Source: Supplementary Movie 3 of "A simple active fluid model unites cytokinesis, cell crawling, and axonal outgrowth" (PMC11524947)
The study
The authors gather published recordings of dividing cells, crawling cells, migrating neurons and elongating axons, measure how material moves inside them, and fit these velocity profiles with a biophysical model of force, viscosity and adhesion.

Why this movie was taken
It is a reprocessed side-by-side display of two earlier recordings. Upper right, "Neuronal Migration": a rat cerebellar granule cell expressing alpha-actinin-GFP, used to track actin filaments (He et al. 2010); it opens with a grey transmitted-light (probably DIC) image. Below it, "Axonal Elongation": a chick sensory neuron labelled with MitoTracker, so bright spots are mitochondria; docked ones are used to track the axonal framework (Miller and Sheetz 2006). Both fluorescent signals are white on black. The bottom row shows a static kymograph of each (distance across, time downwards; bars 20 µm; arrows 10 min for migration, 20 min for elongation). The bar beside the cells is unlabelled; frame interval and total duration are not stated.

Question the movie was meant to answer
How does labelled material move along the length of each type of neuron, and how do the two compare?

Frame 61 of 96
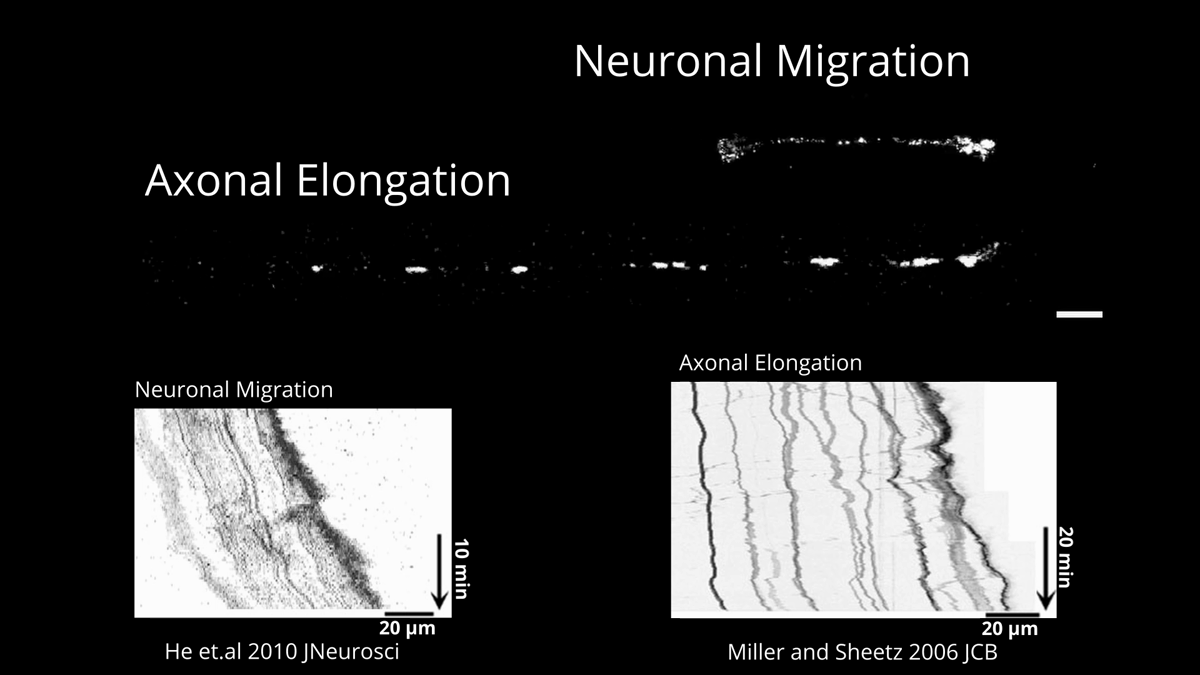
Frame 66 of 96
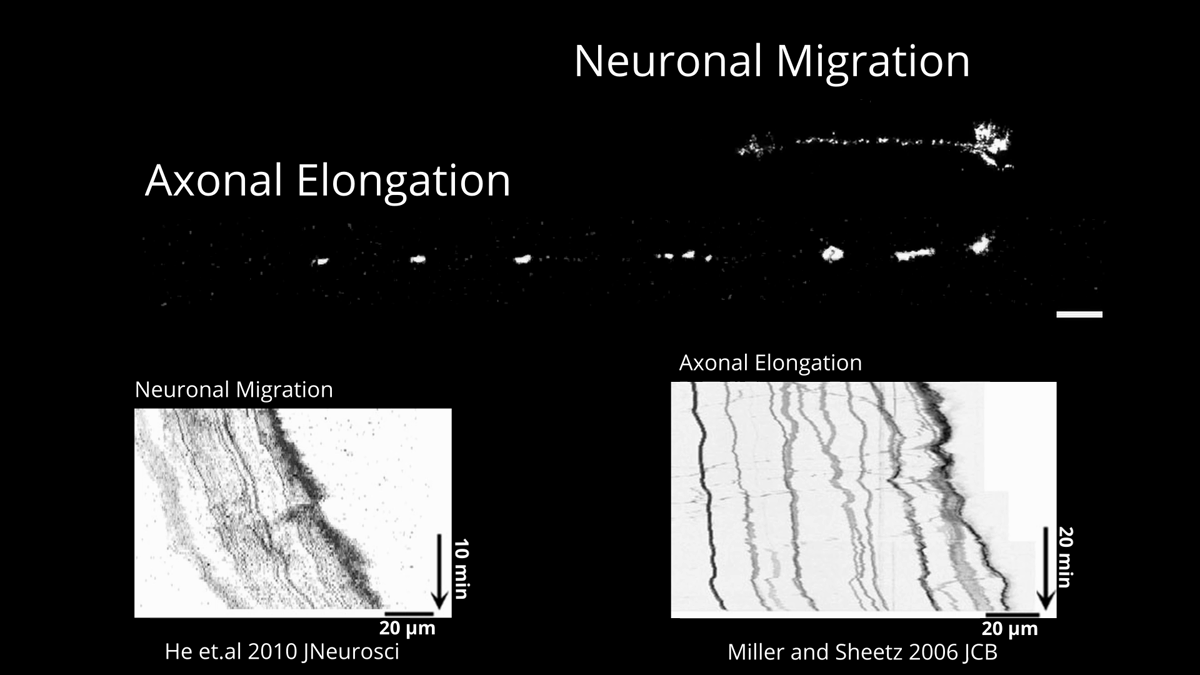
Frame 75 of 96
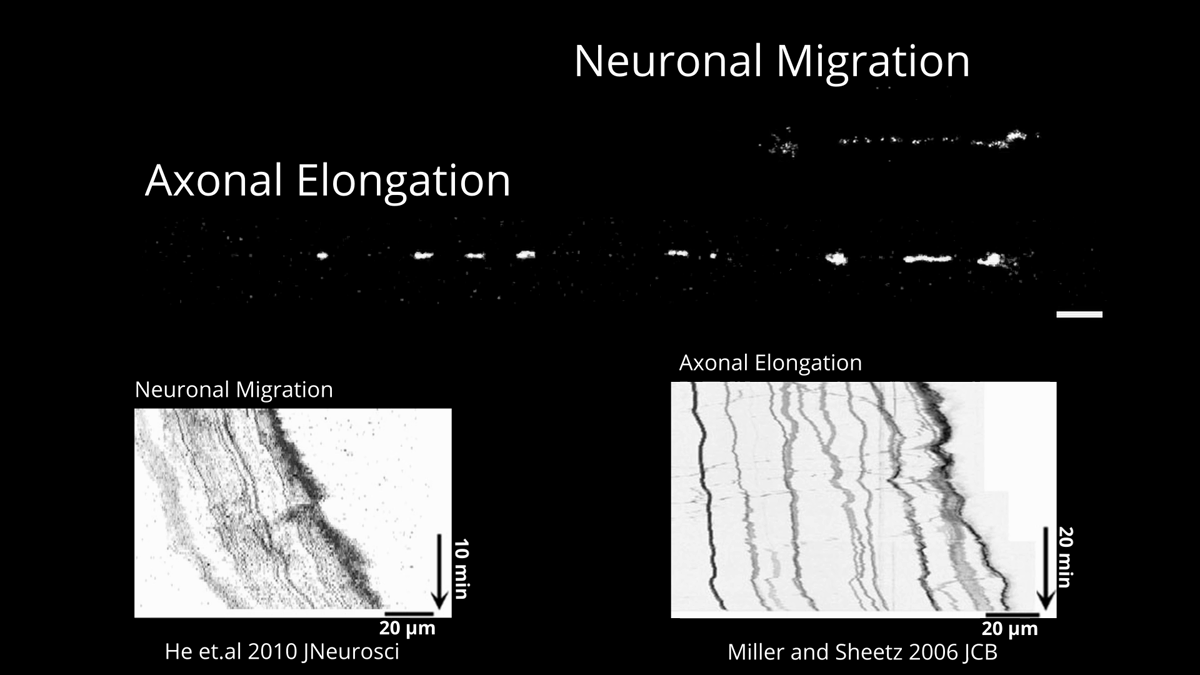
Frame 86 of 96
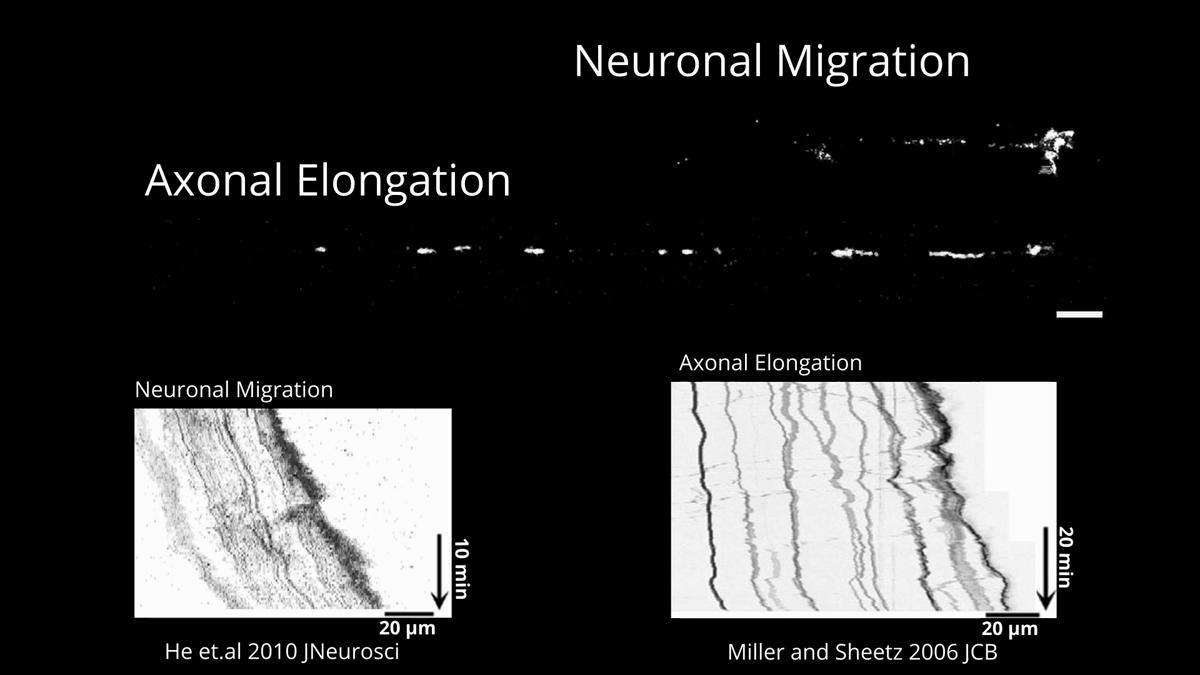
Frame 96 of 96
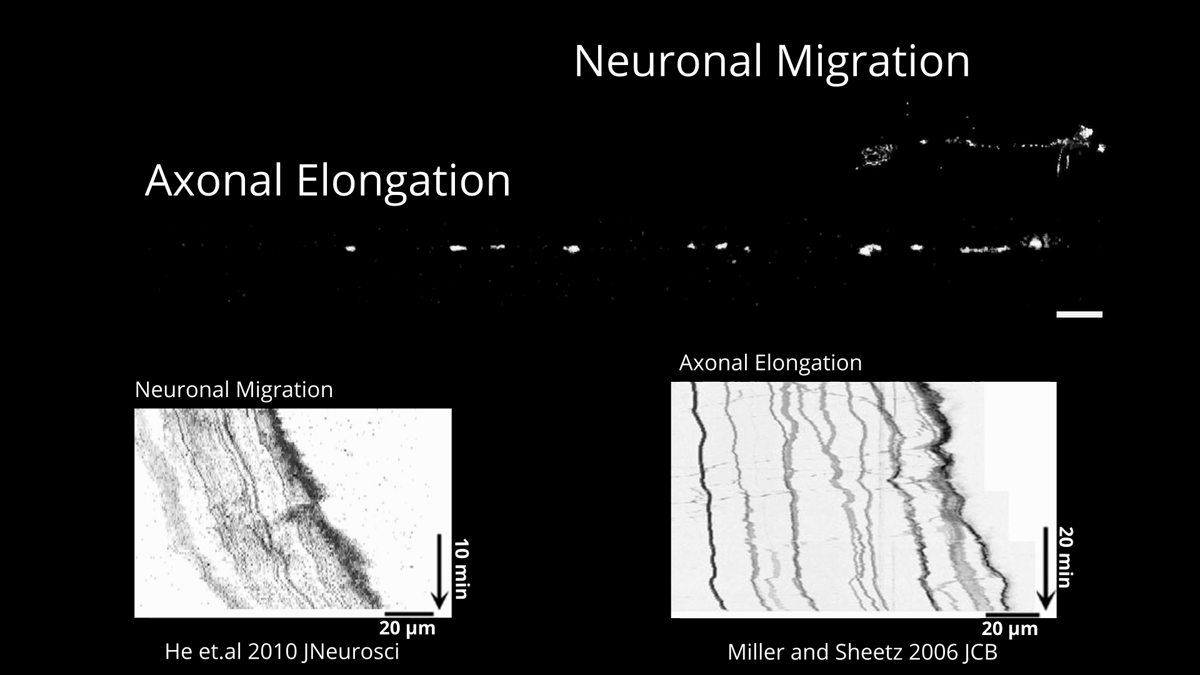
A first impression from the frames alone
A late, nearly uniform shaft surge against a stalled tip supplies a large share of total proximal advance. Seen: in the last several frames the docked mitochondria along the shaft shift forward by similar amounts while the terminal mass stays where it was and tips off-axis. By eye, the most proximal marker gains roughly a third of its whole-movie displacement here. The conclusion that it moves a little under half as far as the tip therefore depends on this ending; stopping near frame 90 would give a steeper gradient. Inference: a uniform shift is not what tip pulling with proximal drag predicts. Pushing or release from behind, with the tip bending under compression, would fit. So would reframing that hides a real recoil of the tip. The two readings imply opposite states of distal tension.

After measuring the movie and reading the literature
Axon shaft catches up while its tip pauses
In the last minutes of this recording of one axon the shaft slides forward almost as one piece while the tip stands still, a kind of catch-up that the same research group has already described for axons whose growing tips pause, although only one of the four tip pauses in this movie shows it.

Two limits come first. The force behind this event cannot be tested here, because the movie has no phase images, tension measurement or cell body and the raw frames are unavailable. And the event is seen once: of four tip stalls in this one axon, only the last has a shaft surge.

An elongating axon lengthens when its growth cone advances, and docked mitochondria report how the framework behind follows. In the last frames the shaft moves and the tip does not. From frames 86-87 to 95-96, 6 of 6 shaft markers advance 21-32 movie pixels while the terminal mass advances 6; for the most proximal marker this is a third of its whole displacement. Raw blob positions agree, as does the kymograph embedded in the movie. The motion begins near frame 82, after a small backward step of the shaft, so part of it is recovery.

Reframing was the main worry. One debris spot moves at most about 7 pixels while the shaft moves 24-34 and the tip none. If all 7 were drift, the shaft still advanced and the tip slipped back slightly. No rigid shift can alter the tip-to-segment gap, which falls from 92 to 55 pixels. Shaft length is constant over frames 86-96, though it grew slightly just before, and a weak distal gradient appears if one measures from frame 82.

The effect on the gradient is as described: the proximal-to-tip ratio is 0.28 at frame 86, 0.35 at 90 and 0.43 at 96, but 0.37 at frame 76, so it depends on where the movie stops.

The mechanical inference goes too far. Contraction at the growth-cone neck, or relaxation of a shaft lagging a tip that had run ahead, predicts the same motion without pushing. The tip lies below the shaft line at frame 82 and above it later, so its position is not evidence of bending under load. Pushing or a proximal release remain possible. Since three other stalls show no surge, a pause alone is not enough; only the last follows a long tip run.

The source paper plots the event in the movie's kymograph; the passages I read do not mention it, and the axon figures show other neurons. The kind of behaviour is in print: the same group's review reports stationary growth cones with bulk advance of 25 um/h and accumulation in paused chick growth cones, and their Drosophila paper says docked mitochondria keep moving during brief pauses. The other movies contain no axon, and the original 2006 paper was not open. What is left is a small quantitative detail in one event.

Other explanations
1) Reframing hides a tip recoil over an immobile shaft. FOR: the canvas was enlarged in steps; only one dim debris spot is usable; up to about 7 px drift and a matching 1 um tip recoil are allowed. AGAINST: the shaft moved 24-34 px against that spot, so reframing explains at most about a quarter; rigid reframing cannot change the tip-to-shaft gap. About 5%.
2) Net pushing from along or behind the shaft, with distal compression and tip bending. FOR: no strain trend along the shaft, distal shortening, off-axis tip; the group's review allows microtubule compression in pauses. AGAINST: neck contraction predicts the same motion; the tip lies on either side of the line; no buckling image. About 15%. That the alternatives imply opposite distal tension is not established.
3) Movement or release of the cell body or a proximal adhesion. FOR: uniform translation; a brief common surge not seen in three other stalls. AGAINST: nothing direct; the proximal axon is out of view. About 9%.
4) Ordinary transport of undocked mitochondria. AGAINST: 6 of 6 markers move together. Under 1%.

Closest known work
Nearest, PMC6275320 (opened, passages), review of neurite outgrowth. SAME: growth cones can be stationary while bulk advance runs at 25 um/h, with the converse equally often; bulk rate only rarely matches growth-cone rate over 10-min intervals; material accumulates and microtubules are compressed in pauses; it cites Miller and Sheetz 2006 for mitochondria accumulating in paused chick growth cones. DIFFERS: the passages read do not describe uniform translation along a whole shaft; the rate here is about 33-45 um/h by an inferred calibration.
PMC3823856 (opened, passages), Drosophila motor neurons in vivo. SAME: docked mitochondria keep translocating when growth cones briefly pause, citing Miller and Sheetz 2006 and Reinsch 1991. DIFFERS: species, setting.
PMC5544698 (opened, passages), chick and Aplysia. SAME: bulk translocation. DIFFERS: recordings split by growth-cone rate; emphasis on correlation.
PMC2063838, Miller and Sheetz 2006, original of this recording: not in the open collection (a check used a wrong id), so its own account was not checked.
PMC4624864: seen in search only.
LEFT AS NEW: at most, how little strain the visible shaft shows in one event.

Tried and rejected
Repeat across tip stalls: came out against a general rule, 1 of 4. Background cross-correlation for registration: uninformative, so one debris spot was used. Surge unprecedented: rejected for m1, 26.6 px in 9 frames early on. Tip bending as evidence of compression: offset on both sides of the shaft line. Cell scale bar: not measured, kymograph calibration used. Original 2006 paper: not open.

